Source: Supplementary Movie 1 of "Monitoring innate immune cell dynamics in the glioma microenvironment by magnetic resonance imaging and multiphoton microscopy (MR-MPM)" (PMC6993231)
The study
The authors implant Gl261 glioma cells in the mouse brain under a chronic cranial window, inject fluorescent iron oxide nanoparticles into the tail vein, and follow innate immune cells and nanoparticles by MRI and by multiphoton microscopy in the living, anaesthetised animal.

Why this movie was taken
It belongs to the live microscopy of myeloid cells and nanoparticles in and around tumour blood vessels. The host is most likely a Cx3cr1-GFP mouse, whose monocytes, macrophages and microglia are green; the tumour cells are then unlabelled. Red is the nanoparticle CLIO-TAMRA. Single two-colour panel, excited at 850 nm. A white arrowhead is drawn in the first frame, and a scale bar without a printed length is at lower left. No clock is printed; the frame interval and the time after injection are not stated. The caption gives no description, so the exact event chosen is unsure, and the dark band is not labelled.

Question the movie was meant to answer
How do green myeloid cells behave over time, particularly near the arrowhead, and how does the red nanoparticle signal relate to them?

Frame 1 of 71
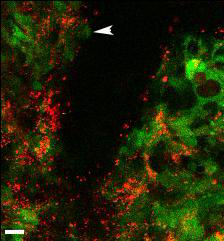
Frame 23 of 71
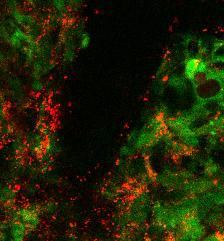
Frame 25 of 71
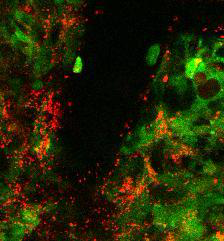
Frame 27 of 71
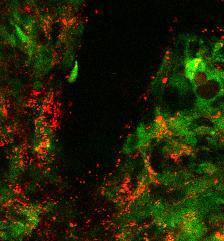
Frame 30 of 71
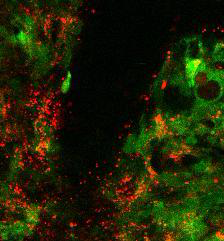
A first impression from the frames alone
Leukocytes return to the same two spots on the vessel wall. Seen: the visitors of frames 25 and 57, separated by many frames and each gone by the next frame, lie at almost the same place on the opposite margin, well under one cell length apart. The visitor of frame 71 lies almost where the first crawler was in frame 23. Inference: these may be local adhesion sites with more endothelial ICAM/VCAM or chemokine, possibly conditioned by the large phagocyte behind the wall, or places where vessel geometry slows cells. The notes treat the visits as independent and do not mention the shared sites. There are only two pairs, so chance or a single favourable focal window along the wall remains possible.

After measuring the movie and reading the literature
Two repeat cell positions, no proven landing spots
Immune cells in a mouse brain-tumour vessel appear twice at nearly the same place on each wall, but one match is two cells moving along the same wall and the other is a single pair that chance can explain.

The key tests for a landing site (arrest, wall contact, flow, adhesion molecules) cannot be run on this movie. What can be said is whether the positions are right and whether chance is enough.

In a mouse brain tumour, green cells pass through a wide dark vessel. The first 22 frames are a still title, leaving 50. On the right margin one cell is present in frame 25 and another in frame 57, each in a single frame, 3 px apart after drift correction. The signal there rises from about 6 to 92 and 69 and is flat in the other frames, so both cells are real. A dark gap lies between each cell and the tissue edge, so contact is not shown.

The left pair was misread. The frame-23 cell is one moment of a crawl that runs down the wall for about 20 frames. The frame-71 cell is also moving, from y 18 to y 39 in the last two frames. A cell placed at random on that upper wall would fall within 3 px of some position of the crawler 76% of the time, or 62% over its whole path. The match shows two cells using the same side, not a shared stopping place.

That leaves one pair, 2 cells, on the right. With two arrivals on a 167 px wall, chance gives such closeness 3.6% of the time; counting the frame-59 cell gives 10.4%. It was noticed after viewing, so this is weak evidence. No further cell-sized visitor to the site turned up at a lower threshold.

Movie 2 has more traffic. Its 12 left and 7 right first appearances show no excess of close pairs, nor do shorter lists without probable track fragments. Against my reading, three of nine probable left-wall cells there first appear within 10 px, though a scan test finds that ordinary (p 0.60). The shorter lists would find two real sites only 16-31% of the time, so Movie 2 does not exclude them. Movie 3 has no such traffic.

The paper cites this movie for adhesion and transmigration but maps no landing sites in the text read, Figs 2-4 or SFigs 1-4. Re-used entry sites are known for neutrophils; the nearest study required at least three cells at one site. Neither pair here meets that.

Seen: four cell positions, and movement on the left. Inferred: that the cells are monocytes and that coincidence explains the right pair. Untested: every proposed cause. Ordinary traffic plus coincidence is the best filing.

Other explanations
1. Local adhesive site on the right wall: about 5%. For: 1 pair, 3 px apart. Against: each cell seen in 1 of 50 frames, a dark gap from the tissue edge, no arrest or adhesion marker measured.

2. Flow or geometry (slow lane below the bend at top right): about 10%. For: the site lies just below the corner where the right wall turns at y about 30. Against: flow unmeasured, frame interval unknown; untested.

3. Favourable focal plane: about 5%. Against: the edge gradient at the site (5.6-8.9) is within the range elsewhere on that wall (2.6-16.5). The two-dimensional edge cannot exclude a depth effect on cells in the lumen.

4. Conditioning by the bright phagocyte: included in rival 1 and untestable here; it stays nearby throughout, yet cells are seen beside it in only 2 of 50 frames.

5. Drift, repeated or spliced frames: rejected.

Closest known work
Nearest: PMC6456621 (passages opened). Neutrophils in cremaster vessels extravasate at hotspots, defined by at least three continuous cells at the same site, usually one or two per 100 um. Same idea; different cell, tissue and step (entry into the wall). The present pairs have 2 cells each and no entry, so nothing is left as an established new result; glioma and Cx3cr1-GFP cells would be only a new setting.

PMC10407253 (passages opened): in vitro, second-wave neutrophils lie nearer first-wave cells than random spots do. The right comparison, with thousands of cells.

PMC5332504 (passages opened): CX3CR1-GFP monocytes crawl in spinal cord vessels in EAE; same reporter and behaviour as the left-wall crawler, no site re-use in the passages read.

PMC5742122 (passages opened): patrolling criteria, at least 60 s stable; cannot be applied without a clock.

PMC9715433 (search abstract only): lymphocyte transmigration hot spots in HEVs.

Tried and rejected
Drift, duplicates, splices: none that matter after frame 22. Noise: rejected. The first low-threshold search was truncated and was replaced by a cell-sized one. Edge gradient as a focal-window test: no special peak. Movie 2 clustering: no excess in the full or reduced lists, but low power once fragments are removed; the reduction was made from track overlays and selected frames, not a full manual track. The Movie 2 test uses first appearances, not proven contacts. Not possible here: flow, z, molecules, phagocyte ablation, micrometres or minutes (no stated scale-bar length or interval).

